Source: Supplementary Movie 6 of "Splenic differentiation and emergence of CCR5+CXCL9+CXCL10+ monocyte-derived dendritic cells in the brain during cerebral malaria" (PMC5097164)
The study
The authors infect mice with Plasmodium berghei ANKA, a model of cerebral malaria, and study monocyte-derived dendritic cells (MO-DCs) and the chemokine receptor CCR5.

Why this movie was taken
It belongs to a set of cell-transfer experiments comparing MO-DCs with and without CCR5. By its caption, MO-DC-enriched cells (CD11b+ CD11c+) from spleens of CCR5-/- mice, 5 days after infection, were labelled with CFSE (green) and injected intravenously, one million per mouse, into infected wild-type (C57BL/6) mice. Anti-CD31-PE (red) marks vascular endothelium. The brain of the living, anaesthetised recipient was filmed by confocal microscopy (x20 objective) through a cranial window with the dura intact. The caption gives imaging at 15-30 min after transfer; the main text says 15-60 min. Single panel, both colours merged. The printed clock appears to run from about 0 to 15 min. No scale bar is visible. Unsure: Movies 3 to 6 share the same caption, although the paper also used CCR5-/- recipients, so donor and recipient genotypes rest on the caption alone.

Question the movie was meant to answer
Where are the labelled transferred cells relative to the brain vessels, how many are there, and how do they behave over time?

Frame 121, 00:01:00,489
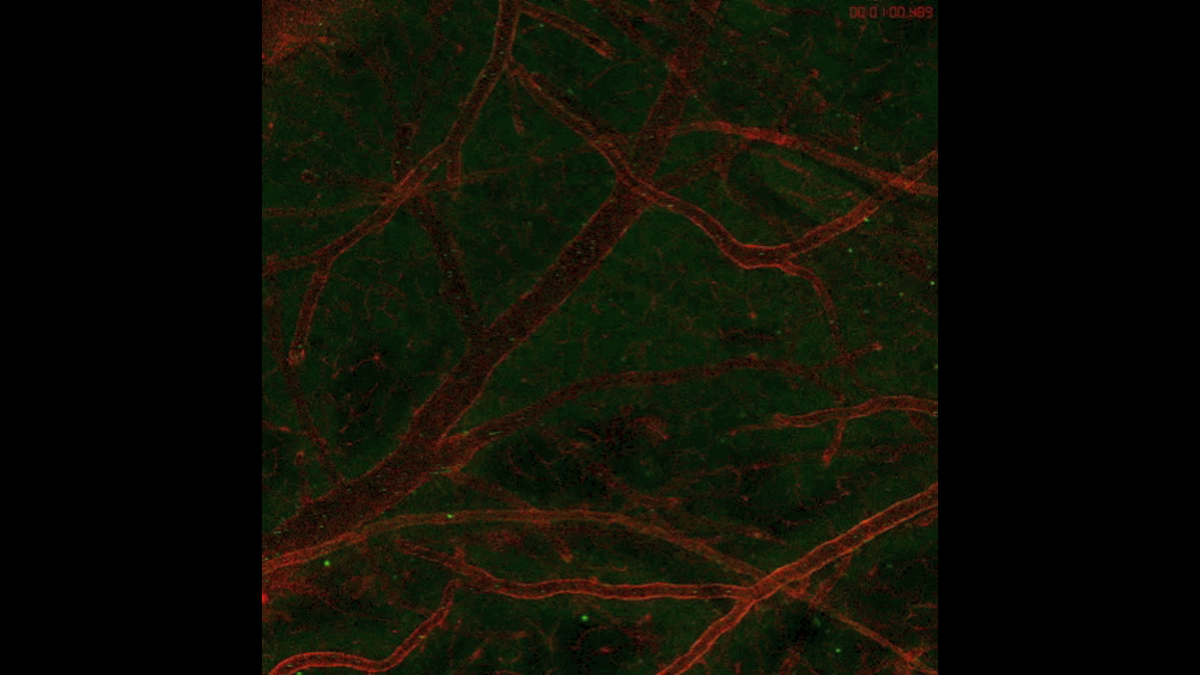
The surface of an infected mouse brain is being filmed beneath its intact dura, and the question is whether transferred CCR5-/- MO-DCs stop in its vessels. Anti-CD31 marks the endothelium, outlining a branching pial network. The broad, weakly marked trunk joined by tributaries is probably a venule, and the narrower vessels with crisp, bright walls are probably arterioles, with fine capillary fragments between them. In the cortex of mice with this infection, CD31 is likewise strong on arterioles and low on postcapillary venules (PMC4256476).

Resting brain endothelium lets most leukocytes stream past. In cerebral malaria, endothelium activated by infection is known to display adhesion molecules and chemokines, including CCR5 ligands, that help leukocytes slow and arrest. Donor cells lacking CCR5 cannot read those ligands through this receptor, so the test is whether they still accumulate.

At one minute on the clock, few CFSE-labelled cells are conspicuous: one compact cell lies along a slender vessel in the lower field, and a few others lie between the large vessels, possibly in capillaries too faint to resolve. Short dashes inside the trunk lie mostly along the scan lines rather than the vessel, as expected if blood carries labelled cells through the plane while only a line or two is drawn; a longer streak in the tributary runs roughly along its vessel. Both suggest that the vessels are perfused. The diffuse parenchymal signal is probably background. One frame cannot separate arrested from slowly moving cells, or show whether any have left the blood.

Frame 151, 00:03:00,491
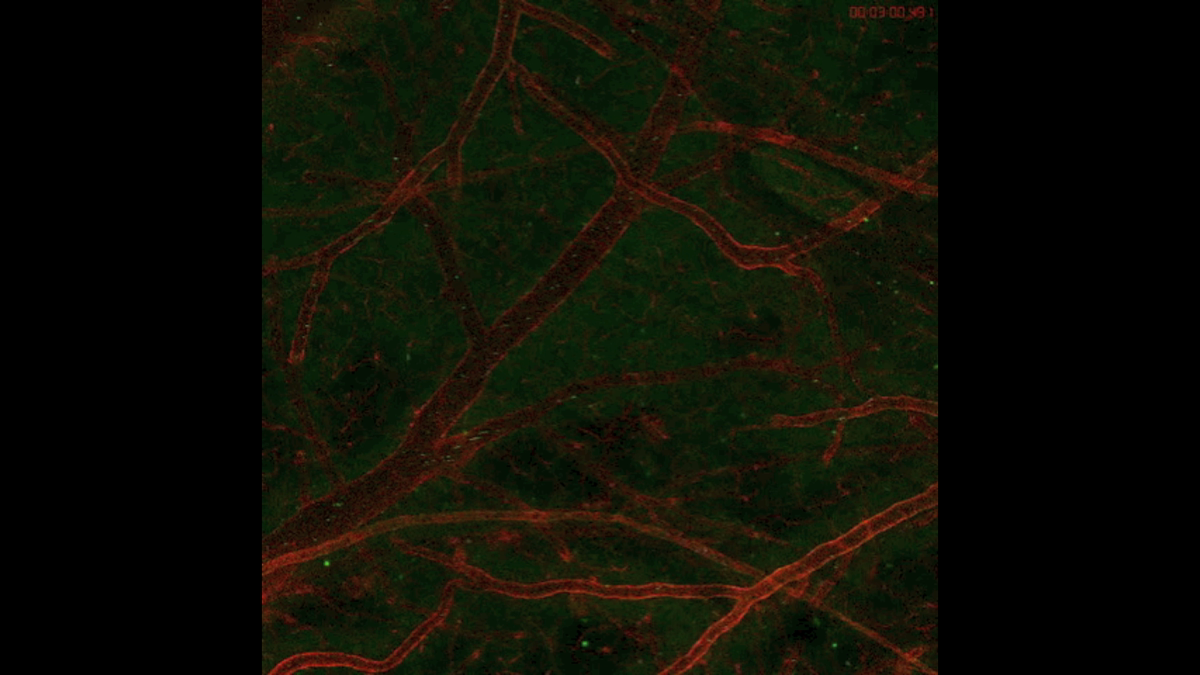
A handful of CCR5-/- MO-DCs are held in this vascular bed while others come and go. Seven or eight of the fifteen to twenty distinct labelled spots keep their places from one scan to the next, including cells beside the trunk's lower end, at the tributary's mouth and along the upper-right branching vessel. They have probably arrested, by adhesion through other receptors or by lodging in capillaries too faint to see. Their retention shows only that CCR5 is not needed for every stop.

The cell on the slender lower vessel has gone by two minutes, so it was passing or only briefly attached. Another appears where a branch meets the trunk at two minutes and is absent at three. The bright lower-field cell holds its place until two minutes, then lies about five cell diameters away at three. A dimmer cell beside a short side branch at the lower right is on one side of it at two minutes and on the other at three, about three diameters away. Each may have crawled or slipped, or been replaced by another. More dashes at the tributary's mouth support continued perfusion. There is no clear build-up and no demonstrable exit from vessels.

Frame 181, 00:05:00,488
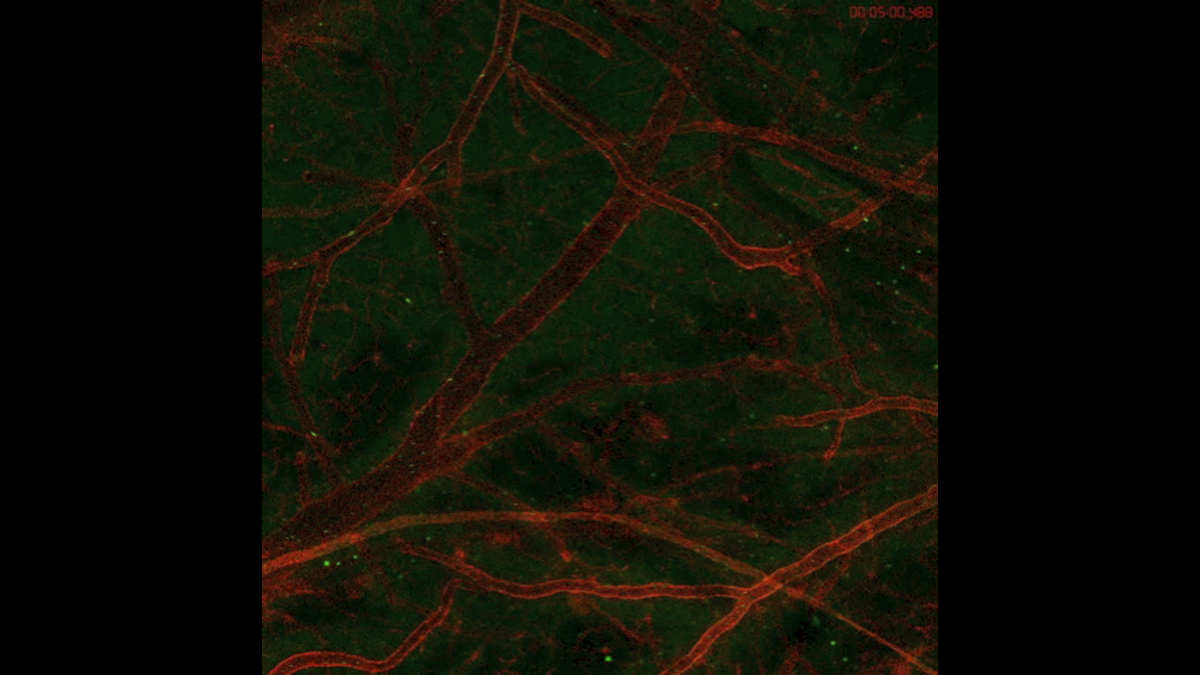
The CCR5-/- MO-DCs divide into cells that hold, cells that move a few diameters and settle, and cells that pass. The cells beside the trunk's lower end and near the upper-right vessel keep their places through five minutes, strengthening the case for stable arrest. The bright lower-field cell shifts again by four minutes, by about five cell diameters as in the minute before, then stays nearly still to five. If it is one cell, two similar steps and then a halt fit crawling on endothelium, or slipping and re-lodging in an unresolved capillary, about equally; replacement by another cell remains possible. The dimmer cell beside the lower-right side branch moves two more diameters in the same direction by four minutes and then also holds.

A labelled streak in a slender left-hand vessel at four minutes is gone by five, and the dashes at the tributary's mouth have cleared, as expected of cells in transit. By five minutes new compact cells appear, including two beside the long-held one near the trunk. Some may have just arrived, but one near the upper-right vessels was already faint at four minutes and held cells are brightening, so slight refocusing is revealing others. One scan cannot establish accumulation, and exit from vessels remains undemonstrated.

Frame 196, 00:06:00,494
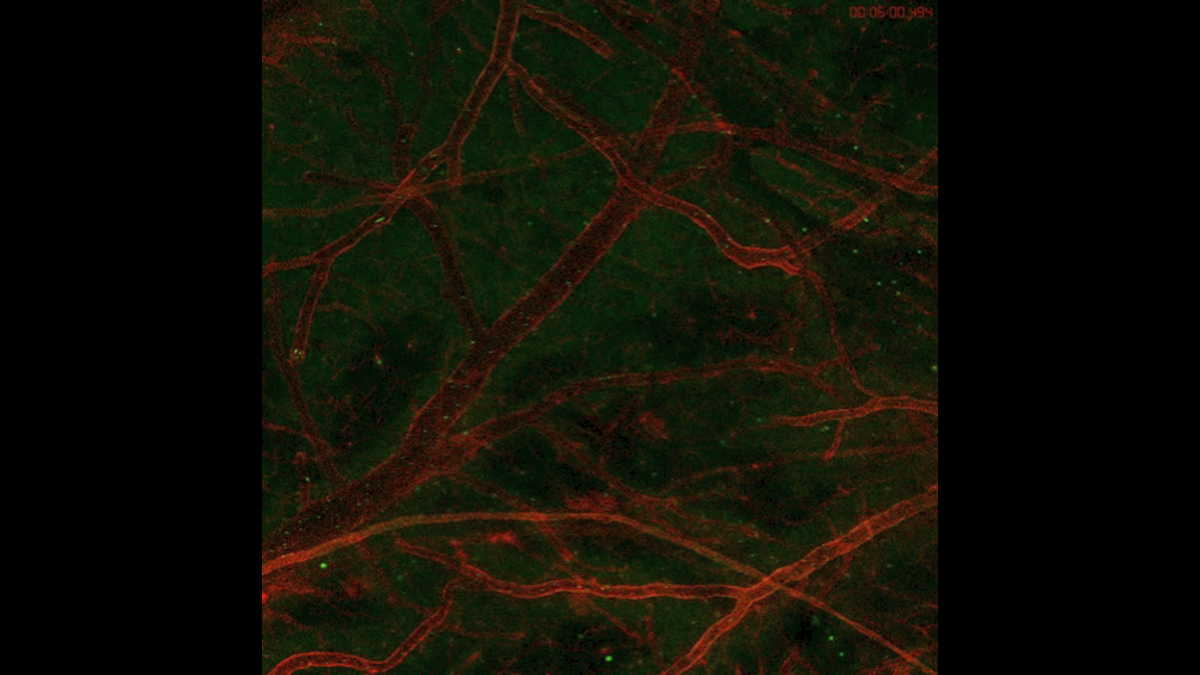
The CCR5-/- MO-DCs keep exchanging between flow and brief stops, while a small set stays held. The long-held cell beside the trunk's lower end remains, but its two neighbours from five minutes are gone, so they were probably passing or only briefly lodged, although altered CD31 detail nearby means a slight focus shift could also have hidden them.

The bright lower-field cell has now stayed put for about two minutes, as expected of firm adhesion or capillary lodging without CCR5, and the cell beside the lower-right side branch has too. Several cells near the upper-right vessels also persist, and others have appeared or vanished around them.

The streak in the slender left-hand vessel at five minutes has gone. New streaks lie along the upper-left vessel and the tributary, and dashes are more evident in the trunk, consistent with continuing blood-borne passage. Retention therefore shows no clear net build-up this minute, and no cell can be shown to leave a vessel.

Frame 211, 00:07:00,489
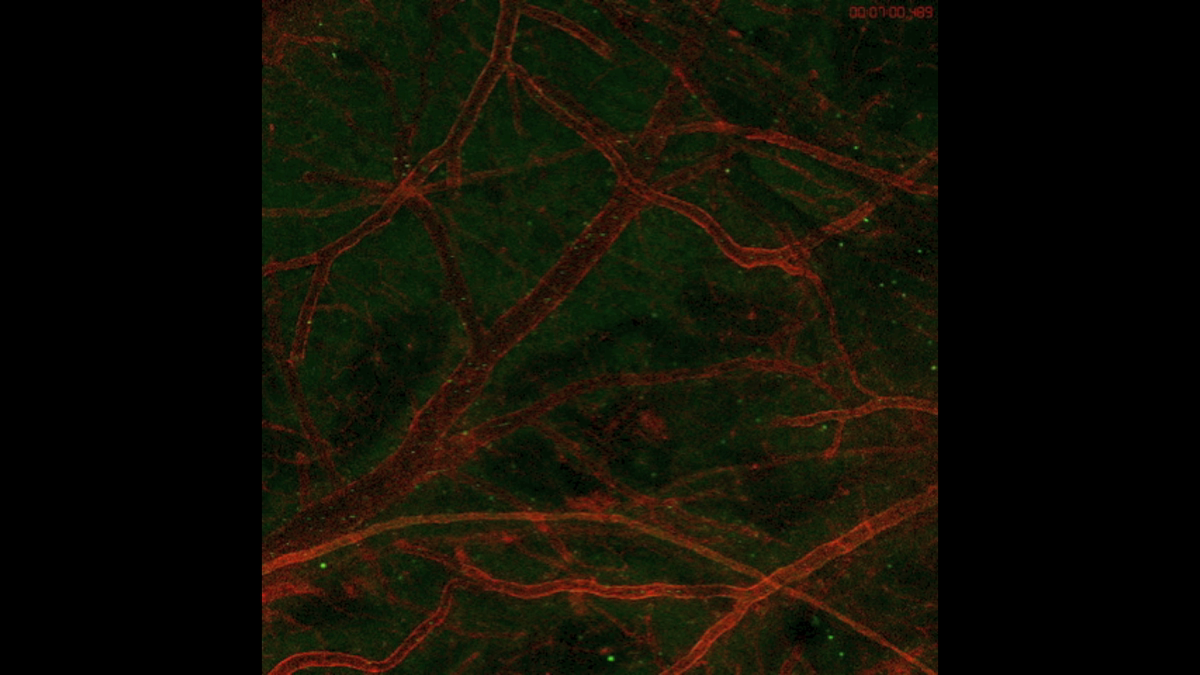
The CCR5-/- MO-DCs remain split between a stable held set and cells that pass through or stop briefly, and one new cell stops. It appears beside a fine vessel in the upper-left corner at seven minutes, where nothing was labelled at six while a neighbouring spot kept its brightness, so it probably arrived rather than came into focus.

The cell beside the trunk's lower end, the bright lower-field cell and the pair to its right all stay put or move less than about a cell diameter. The lower-field cell has therefore been held for about three minutes. In this malaria model, blocking the integrin LFA-1 prevented leukocyte adhesion (PMC3486917), and in other inflamed vessels LFA-1 and VLA-4 hold leukocytes on ICAM-1 and VCAM-1. They could do so here without CCR5, but capillary lodging would look the same.

Near the upper-right vessels turnover is visible. Several cells persist, two beside the branching vessel have gone, and one appears farther up; slight refocusing may account for some of this. Another cell there may have slipped a short way or been replaced. The upper-left streak has cleared, while fresh dashes lie in the middle and upper trunk, as expected of cells still arriving in blood. Total numbers barely change, and no exit from vessels can be shown.

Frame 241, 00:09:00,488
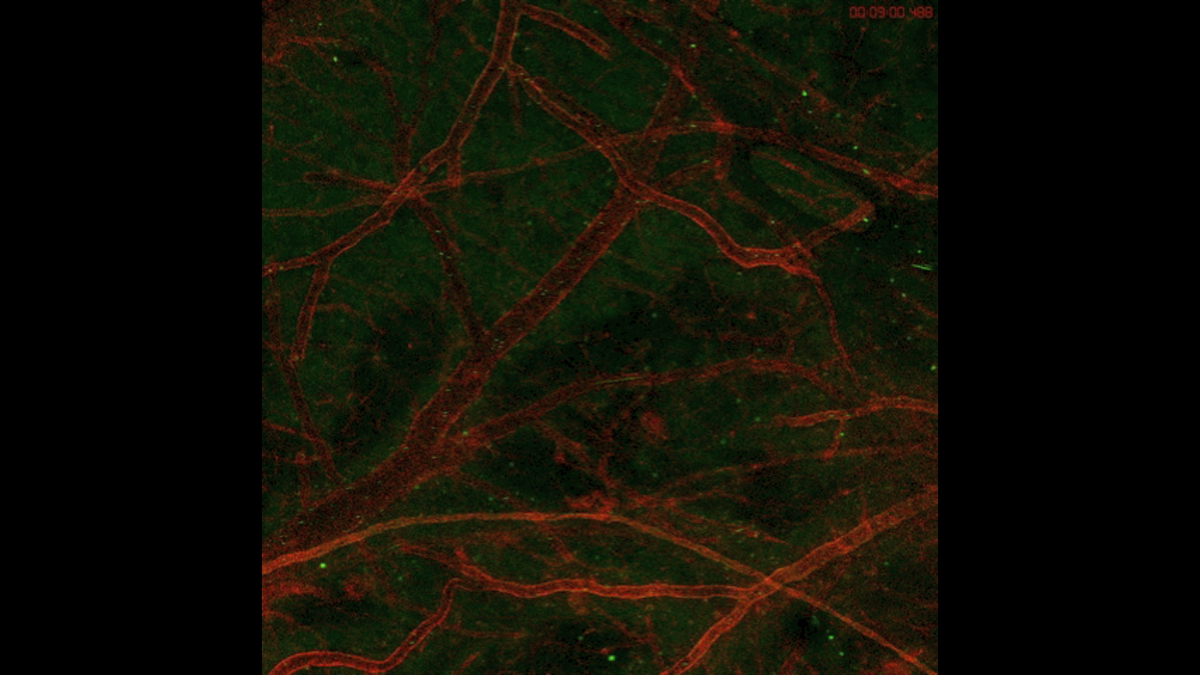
The CCR5-/- MO-DCs continue in a mixture of holding, slow movement and passage. The cell beside the trunk's lower end, the bright lower-field cell and the pair to its right keep their places at eight and nine minutes. The lower-field cell has now been held for about five minutes, too long for ordinary rolling and in keeping with firm CCR5-independent adhesion or capillary lodging. The upper-left corner cell that appeared at seven minutes is also still there, so it has made a lasting stop.

The cell beside the lower-right side branch, still for about three minutes, lies over the branch at eight, some three diameters away, and rests there at nine. A pause followed by a short move back the way it came fits a cell crawling on endothelium, although replacement is possible.

Other cells turn over. Some near the upper-right vessels have gone and new compact ones appear higher up. Streaks near the upper-right vessel at eight minutes, and along the middle tributary and at the right margin at nine, are probably cells carried by flow.

The upper-right branch loses its outer CD31-marked segment by eight minutes, most likely because tissue shifted out of the focal plane rather than because the vessel closed. Held cells also look brighter and more faint spots appear, so the higher number now visible cannot be read as recruitment. Exit from vessels is still not shown.

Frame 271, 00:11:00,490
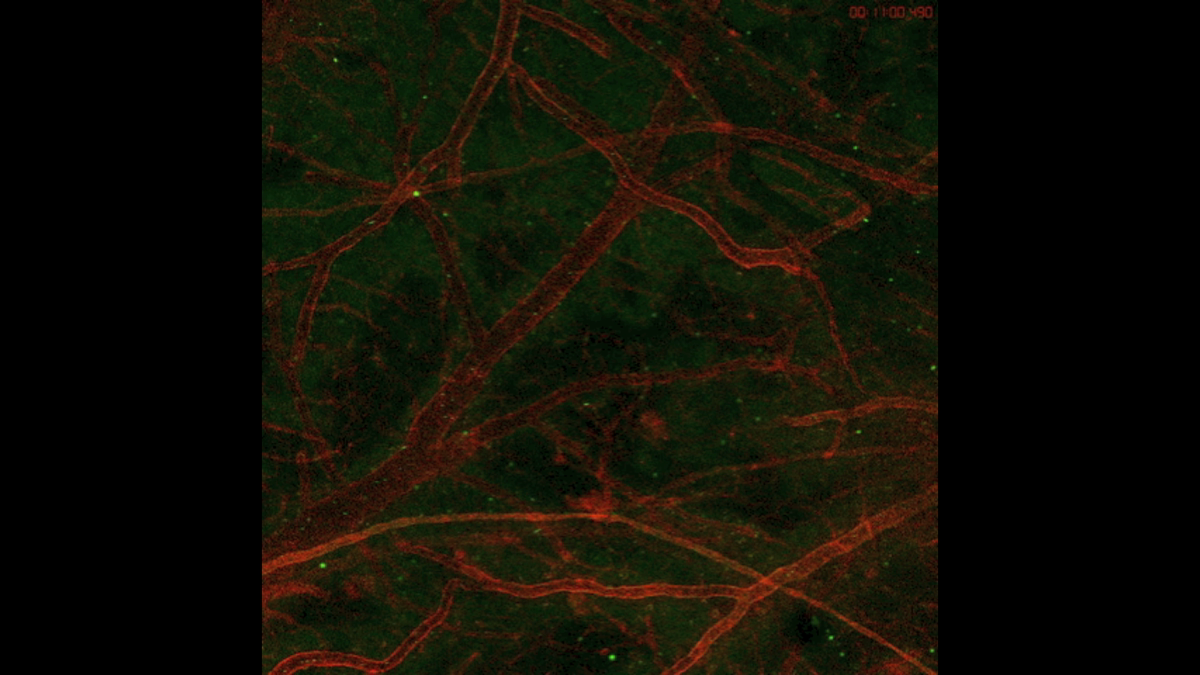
The CCR5-/- MO-DCs add one more lasting stop, while others stay only briefly. A bright cell appears near the lower-right edge at ten minutes, where none was visible at nine, and is still there at eleven. The cell beside the trunk's lower end and the bright lower-field cell have not moved, so the latter has been held for about seven minutes. The upper-left corner cell, one beside the upper-right branching vessel and a dimmer one at the tributary's mouth also persist.

Other stops prove shorter. At ten minutes, two cells lie along the trunk's wall and a bright one sits between trunk and tributary, possibly in an unresolved capillary; all three have gone by eleven. Such contacts fit weak, reversible tethering, perhaps through selectins or VCAM-1, that never matures into firm arrest, though slow transit or a slight focus shift is possible.

Two cells seem to move slowly. The one at the lower-right side branch lies about three diameters beyond it by eleven minutes. In the upper left, a bright cell beside the descending vessel at ten minutes is followed at eleven by one of similar brightness on the nearby vessel crossing, some five to six diameters away, with a dimmer cell close to the first position. The bright one may have moved, or be a newcomer. No exit from vessels can be shown.

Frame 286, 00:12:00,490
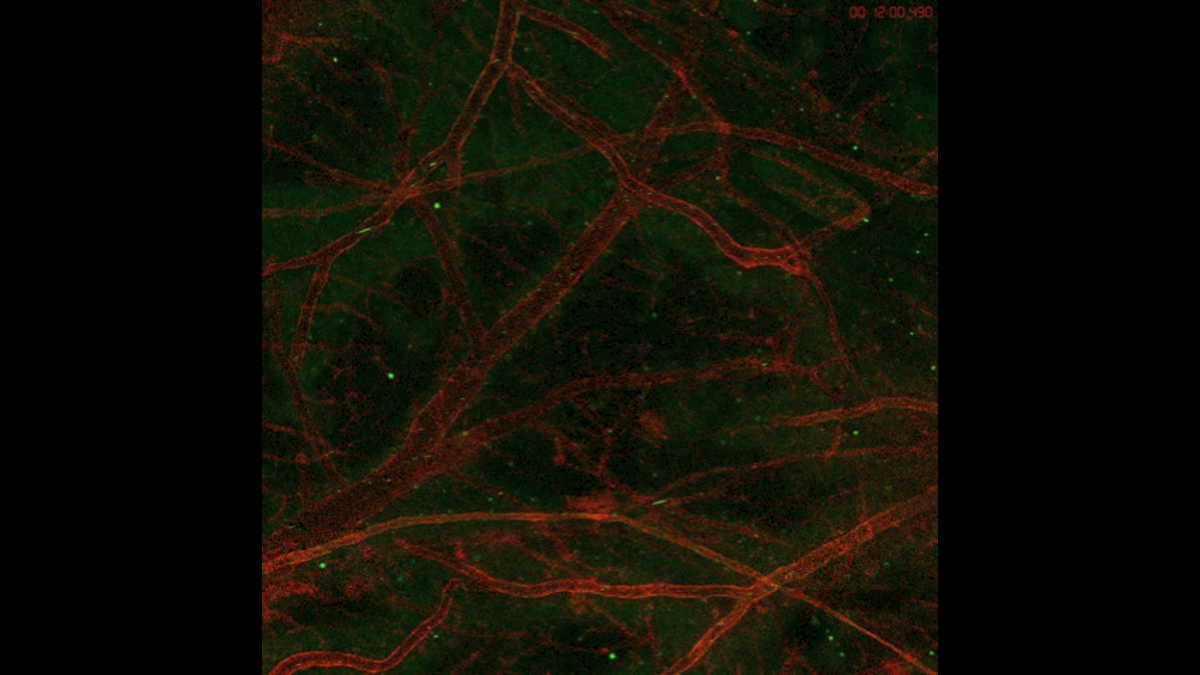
The CCR5-/- MO-DCs continue to pass or pause around a small held set. The cell beside the trunk's lower end, the bright lower-field cell and the pair to its right stay put, so the lower-field cell has now been held for about eight minutes. Cells in the upper-left corner, near the lower-right edge, by the upper-right branching vessel and at the tributary's mouth also persist.

At the upper-left crossing, the bright cell and its dimmer neighbour have gone, and one bright cell lies between their former positions, beside the descending vessel, almost exactly where a bright cell lay at ten minutes. If it is the crossing cell, it went about five diameters out and five back within two minutes. That fits crawling, or a capillary with unsteady flow, better than steady slipping downstream. A newcomer is equally possible, and lying between visible vessels does not prove exit.

Another bright cell appears in tissue left of the trunk, probably newly lodged or just passing. Streaks along the upper-left vessel and a slender lower vessel indicate continuing blood flow. There is still no clear accumulation beyond the few individual stops.

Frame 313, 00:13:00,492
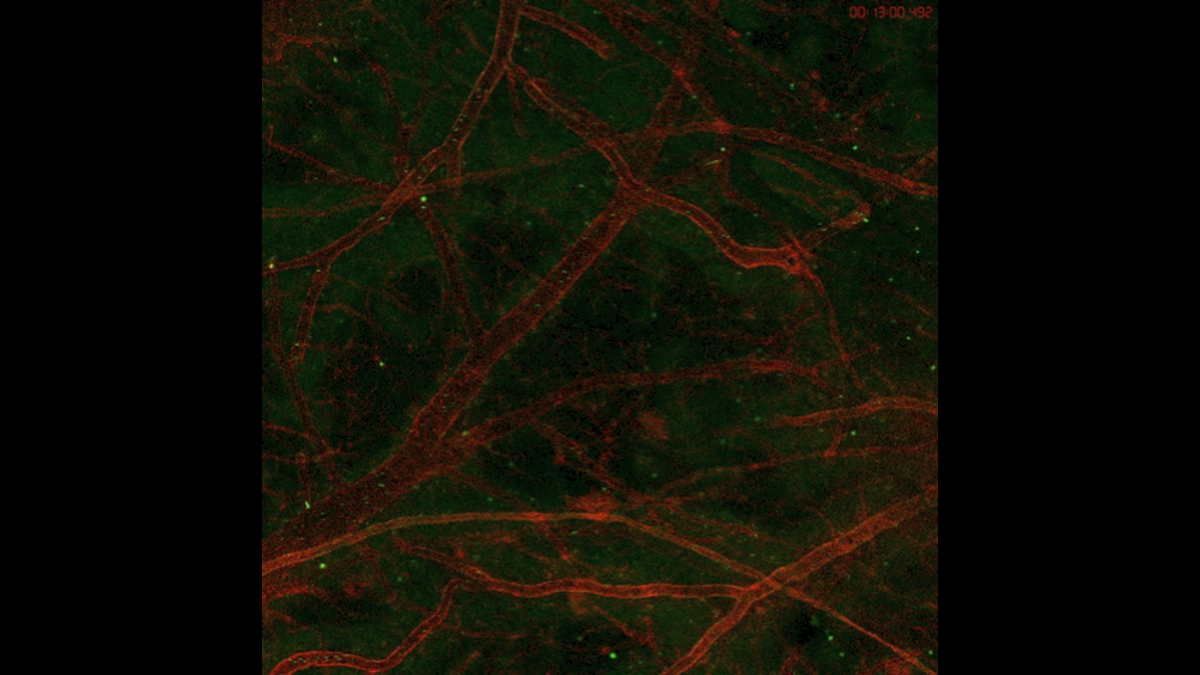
The CCR5-/- MO-DCs are still held in small numbers while others move on. The cell beside the trunk's lower end and the bright lower-field cell stay put, so the latter has been held for about nine minutes. The cell at the tributary's mouth also persists, as do those in the upper-left corner and near the lower-right edge.

The bright cell near the upper-left crossing now lies about three cell diameters back toward the crossing. If it is the same cell throughout, this second reversal fits crawling or unsteady capillary flow better than steady slipping downstream. The cell left of the trunk seems to have shifted a similar distance, and is dimmer, unless another replaced it. Neighbouring vessels keep their positions, so tissue drift alone cannot explain either.

A bent, elongated cell appears where a slender vessel meets the trunk's edge, perhaps deforming as it enters or pauses. Fresh dashes in the trunk and upper-left vessel show continued passage. The upper-right branch's outer segment is partly visible again, supporting refocusing rather than closure. No clear accumulation or exit follows.

